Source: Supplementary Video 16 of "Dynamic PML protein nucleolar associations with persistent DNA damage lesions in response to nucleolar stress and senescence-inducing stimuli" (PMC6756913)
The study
The authors expose human retinal pigment epithelial cells (RPE-1 hTERT) to the DNA-damaging drug doxorubicin at a senescence-inducing dose, and use live and high-resolution microscopy to study PML protein at the nucleolus. PML is normally diffuse and in small dots, the PML nuclear bodies. At nucleoli the authors name its forms by their 2-D look: caps, forks, circles, and PML-NDS (small bodies beside the nucleolus).

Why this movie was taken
It belongs to a series following individual PML-NDS. Living cells stably expressing EGFP-PML IV (PML) and RFP-B23 (nucleolar marker) received 0.75 µM doxorubicin for 48 h, then were filmed after drug removal by fluorescence time-lapse (40× objective), in sessions within about 2–34 h after washout. The frames are one greyscale panel, without labels, clock or scale bar; the channel is probably EGFP-PML IV, but this is not stated. Session, frame interval and scale for this clip are unknown.

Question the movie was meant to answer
What happens over time to a PML-NDS and the PML structures around it after the drug is removed?

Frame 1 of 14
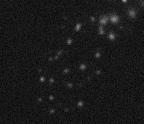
This is probably one nucleus of an RPE-1 cell, its PML reported by EGFP-PML IV, recovering from two days of doxorubicin, with PML from a neighbour possibly in view. PML normally assembles with SUMO and client proteins such as DAXX and Sp100 into nuclear bodies, condensates that exchange molecules with a diffuse nuclear pool and largely stay out of nucleoli. Doxorubicin poisons topoisomerase II and inhibits rDNA transcription. In other work from RPE-1 cells, diffuse PML then gathers on the nucleolar cap as a bowl, isoform IV carries the region that recognises the cap, and PML-NDS form beside the nucleolus once transcription resumes (PMC11466457). Once the drug is gone, a PML-NDS could persist, dissolve, fuse with neighbours, or exchange material with PML on a nucleolus, and the movie tests which.

At this moment most PML is condensed: about twenty compact bodies lie scattered over a nearly signal-free background, as expected of nuclear bodies in a damaged nucleus. At one end, larger and brighter bodies crowd around a small PML-poor gap, one with a short tail-like strand of PML. They may border a nucleolus or belong to a neighbouring nucleus; without the B23 channel one frame cannot tell. Nearer the middle, a thin, faint chain of PML links small bodies. As the only elongated PML there, it is another candidate for PML at a nucleolus. No direction of change can be read yet.

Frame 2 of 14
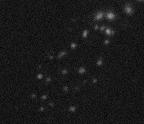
The nucleus is turning inside its cell, and most PML bodies turn with it. Bodies at opposite ends of the scattered group shift in opposite directions, consistent with a roughly 10° rotation that keeps their arrangement. Most are thus passengers, probably tethered to or caged by chromatin, while the cytoskeleton may turn the nucleus; whole-cell movement is also possible.

The largest bodies at the upper end do not follow this rotation. They slide together another way, so they probably belong to a second, adjoining nucleus. This weakens my earlier reading of that cluster as one nucleolar border. The "tail" there has come apart into separate bodies as the groups shift, suggesting it was partly chance overlap.

In the rotating nucleus, the faint chain now looks like one short, elongated structure beside a small body, perhaps because two pieces drew together, though tilt could hide the gap. No body has clearly dissolved; dim ones may simply change focus.

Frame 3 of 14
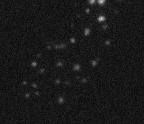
The nucleus turns by about another 10° and also drifts, yet keeps its PML bodies in nearly the same arrangement. Nearly every body from the previous frame has a counterpart here, so the PML condensates look stable over this interval, probably held by surrounding chromatin while cytoskeletal forces move the nucleus.

The large, bright bodies move off together, widening the gap from the rotating group. This strengthens the case for a second nucleus, although I still have no nuclear marker. Within that departing group, one small body is no longer resolved beside a bright, now broader neighbour: the two may have fused, but overlap or a change of focus would look the same.

In the rotating nucleus, the elongated PML structure is again a beaded row, which weakens my suggestion that its pieces had drawn together; tilt may change how well they resolve. Yet the row as a whole now holds more PML signal, while compact bodies nearby keep theirs, so PML may be gathering along it from the diffuse pool. One interval is not enough to tell recruitment from a better focus on this structure. Without the B23 signal, I cannot tell whether the row lies against a nucleolus.

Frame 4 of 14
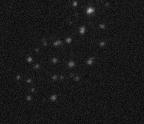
The nucleus continues to turn, but by only 3–4°, about a third of its earlier step, while it also drifts. Most PML bodies keep their relative positions, so they still look held by chromatin. One small body at the edge opposite the second nucleus is an exception: it has either moved relative to its neighbours, or it has faded while another came into focus nearby.

The brightest bodies move together much farther than the rotating group, and two leave view, further supporting a second nucleus. A small body that lay beside the brightest one instead stays with the rotating nucleus, so their closeness was probably overlap between nuclei rather than contact between PML bodies.

The beaded PML row is now shorter and brighter, with two joined parts. Its pieces may be drawing together, but it has already alternated between these looks, so tilt or focus remains as likely. Its total PML signal is kept or slightly higher, so the row condenses or reorients rather than losing PML. No PML structure has clearly fused or dissolved.

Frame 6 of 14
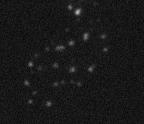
Two small PML bodies at the nuclear edge farthest from the second nucleus have probably fused. They first draw closer, then one brighter body, slightly elongated along the line that joined them, replaces them at about their midpoint. The new body carries nearly the summed signal of the two, which coalescence predicts and loss of one partner from focus does not. PML condensates behave like liquid droplets held by SUMO–SIM contacts (PMC8430037), so contact could lead to merging. Overlap in depth is still possible. One partner is probably the edge body I flagged earlier, which favours real movement over fading.

The nucleus keeps drifting and turning the same way, by about 4° in total. Several central bodies hold their spacing, but two pairs near its margins close up, so the nucleus is probably tilting or deforming, or local chromatin is moving.

The brightest body and its companion, probably in the second nucleus, quickly draw together and then hold their distance without merging. The beaded PML row again resolves into about three parts and gains signal, by roughly a fifth since frame 4, while compact bodies nearby do not brighten. It is therefore probably collecting PML rather than contracting. A nearby small body dims, perhaps by leaving focus.

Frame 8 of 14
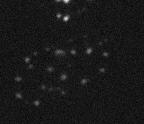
The nucleus turns about 14° early in the interval and then almost stops, drifting with little rotation. The larger PML bodies keep most of their arrangement, so they still look embedded in chromatin that the nucleus carries along. The bright bodies of the probable second nucleus hold still during the turn, then move with the later drift as a second pair comes into view. Whole-cell or stage movement may explain that shared part.

A second fusion is probable at the far edge. Two small neighbouring bodies edge closer and then give way to one brighter, obliquely elongated body between their expected positions. It carries about the summed signal of both, which favours coalescence over one partner leaving focus, although one could have passed behind the other. The earlier fused body has not visibly split. Nearby, a dim body also approaches a brighter neighbour without merging.

The PML row thickens into a continuous band and again gains signal, by about 15%, without dimming at its peak. That is the opposite of loosening or simple defocus. PML is probably still being recruited to this structure, as when diffuse PML coats a nucleolar cap in other work, but its nucleolar contact remains unknown.

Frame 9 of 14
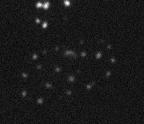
Several more PML bodies probably coalesce. Inside the nucleus, a line of four dim bodies, visible as four since frame 4, becomes two brighter ones. One carries nearly the summed signal of the pair it replaces, which fits fusion better than fading or defocus. The other carries about four-fifths, so it is less certain. The possible second fusion product at the far edge remains single. At the margin, a dim body that had approached a brighter neighbour moves away again, farther than rotation predicts, so PML bodies can also come close and part.

The two PML groups now move in opposite directions. The main nucleus drifts and turns by roughly 6–7°, the same way as before, carrying most bodies in a stable arrangement, while the brightest bodies travel together the other way, past its near edge. This is the clearest sign yet that they belong to a separate nucleus, and stage drift alone cannot explain it. Their paired bodies stay close without merging.

The former PML row is now a smooth arc with a faint tail, larger and slightly richer in PML than before. PML is probably spreading along a curved surface, perhaps a nucleolus, though tilt could contribute and B23 is not shown.

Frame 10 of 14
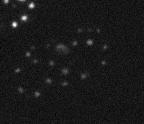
The elongated PML structure near the middle of the nucleus now looks more like part of a curved shell than a row of bodies. Its brighter arc persists, while a broad, dimmer patch of PML has appeared beneath and beside it, where only a faint tail showed before. The structure gains area and signal together, so PML is being added, or a wider part of a shell has come into view, rather than the arc dispersing. PML coating a nucleolus and seen obliquely could give this form. A few compact bodies dim slightly, so focus has shifted a little, and without B23 I cannot call it a cap.

The main nucleus drifts and reverses its rotation, turning about 6–7° back and cancelling its previous step, while carrying most bodies in their arrangement. Its turning is therefore not a steady one-way rotation. One compact body shifts relative to its neighbours, toward two others but without touching them, so chromatin confinement allows some local movement or the nucleus has deformed there.

The probable second nucleus moves much farther, and its bright bodies change spacing and orientation. They cannot be matched one to one, so I cannot say whether its earlier close pair separated.

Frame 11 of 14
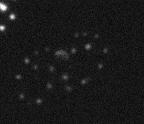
The curved PML structure near the middle of the nucleus keeps the broad patch that appeared beneath it and becomes a larger, lumpy arc with one end bent down. The patch is as strong as before and the structure gains a little more signal, so the widening was not a brief change of focus. PML is probably building up a partial shell on a curved surface, which could cover part of a nucleolus, but without B23 I cannot place it.

The main nucleus drifts and turns only about 2–3° further in the reversed direction, still carrying most PML bodies together. Two bodies stray from that shared motion. A dim marginal one leaves its brighter neighbour, and a small one near the far edge slides toward another without touching. Chromatin thus seems to confine these condensates loosely, although nuclear deformation could contribute. The coalesced bodies of the far edge and interior all remain single.

The probable second nucleus keeps moving away much faster. Its large bright bodies cannot be matched uniquely, so the broadest one is not evidence of fusion.

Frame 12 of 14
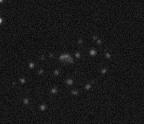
The main nucleus now drifts with almost no rotation, about 1° or less, so the reversed turning has nearly stopped. Nearly all its PML bodies shift by a similar distance, as expected of condensates carried within chromatin.

One dim marginal body is an exception: it moves well beyond the shared drift and roughly halves its distance to a neighbour, yet remains separate. Local chromatin movement or loosened confinement could explain this, although one body leaving focus as another enters would look similar.

The curved PML structure becomes brighter and two-lobed along its upper part and keeps its bent end and its area, which supports a persistent, uneven assembly. The compact body beside it travels with it, still separated by a dark gap, with no visible merging or splitting. That body could be a PML-NDS next to a nucleolar PML coat, but without B23 this is a guess.

The probable second nucleus has almost left view, so its bodies' fate cannot be followed. Two dim bodies on the main nucleus's near side persist without measurable fading.

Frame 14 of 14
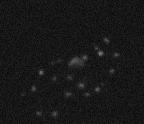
The curved PML structure has spread far enough to meet the small compact PML body beside it, which remains distinct. The compact body has hardly left its place among the other nuclear bodies, so the contact comes mainly from the growing structure reaching it. If these are a PML-coated nucleolus and a PML-NDS, this is contact without visible fusion, though tilt could exaggerate the overlap and B23 is not shown. The lumpy, two-lobed arc is now a thicker, smoother dome, strongest along its convex side and fading inward, as expected of a partial shell seen obliquely. Its peak is slightly dimmer but its total PML is not lower, so PML has spread over a larger surface rather than dispersed.

Near the margin, the dim body that earlier approached its neighbour is no longer separate; one elongated body lies along their former axis, so they may be coalescing. Another dim body moves to less than half its earlier distance from the large bright one without joining it.

The nucleus turns about 5° further in the reversed direction. Frame 13 merely repeats frame 12, so these changes appear in a single step. Most bodies still travel together, and none has clearly dissolved.

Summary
PML condenses into nuclear bodies that exchange molecules with a diffuse pool. In other work, doxorubicin stress makes diffuse PML gather on nucleolar caps as bowls, and PML-NDS form beside nucleoli that resume transcription (PMC11466457). Here, probably EGFP-PML IV, with no clock, reports recovery after washout, so I give times as frames; frame 13 repeats frame 12. The main change is a build-up of PML at one site near the middle of the nucleus. A thin, faint row (frame 1) becomes a thicker band (frame 8), a broad, lumpy arc (frames 10–12) and a smooth dome (frame 14). Its PML signal and its area both rise more than threefold, almost without pause, while compact bodies keep or lose signal. Meanwhile small bodies merge: four pairs are each replaced by one body, at frames 5–6 and 7–8 at the far edge and two at frames 8–9 inside the nucleus. The nucleus turns about 53° between frames 1 and 9, then about 15° back, with most bodies holding their arrangement. A brighter group moves independently, probably in a second nucleus, and leaves view late in the movie.

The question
The movie answers this partly. My candidate PML-NDS, the compact body beside the growing structure, persists from frame 1 to 14 with slowly falling signal and does not dissolve. It hardly moves among its neighbours. Instead the PML structure expands until it touches the body in frame 14. The likeliest reading is that new PML coats a nucleolus next to a lasting PML body, and the coat reaches it. Supplementary Video 12, which shows B23, has a related sequence: a compact PML body beside a nucleolus, PML gathering on that nucleolus, then contact and joining. This clip ends at contact, so fusion is not shown. The row itself could instead have been the PML-NDS, growing in place. Without B23, neither identity nor nucleolar contact can be confirmed.

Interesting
First, the dome gains PML after the drug is gone. It grows through both the forward and the reversed turn, and compact bodies do not brighten with it, so tilt or focus is an unlikely sole cause. Renewed rDNA stress could recruit diffuse PML. I am confident of the growth, not of its cause. Imaging B23 and an RNA polymerase I subunit together with PML, with photobleaching of nearby bodies, would test whether PML comes from the diffuse pool.

Second, eight small bodies become four, which remain single to the end. In three pairs the product carries about the summed signal, as coalescence predicts; the fourth is less certain. Coalescence could enlarge PML bodies during recovery. My confidence is fairly high for three, because overlap in depth remains possible. Fast z-stacks with photoconvertible PML would show whether contents mix; SUMO-binding mutants would test the mechanism.

Third, the nucleus turns far and then partly back while its bodies hold their pattern. Cytoskeletal forces may be turning it through its envelope links. The turn is clear, its cause is not. Lamin and DNA labels, with dynein or LINC-complex disruption, would test this.

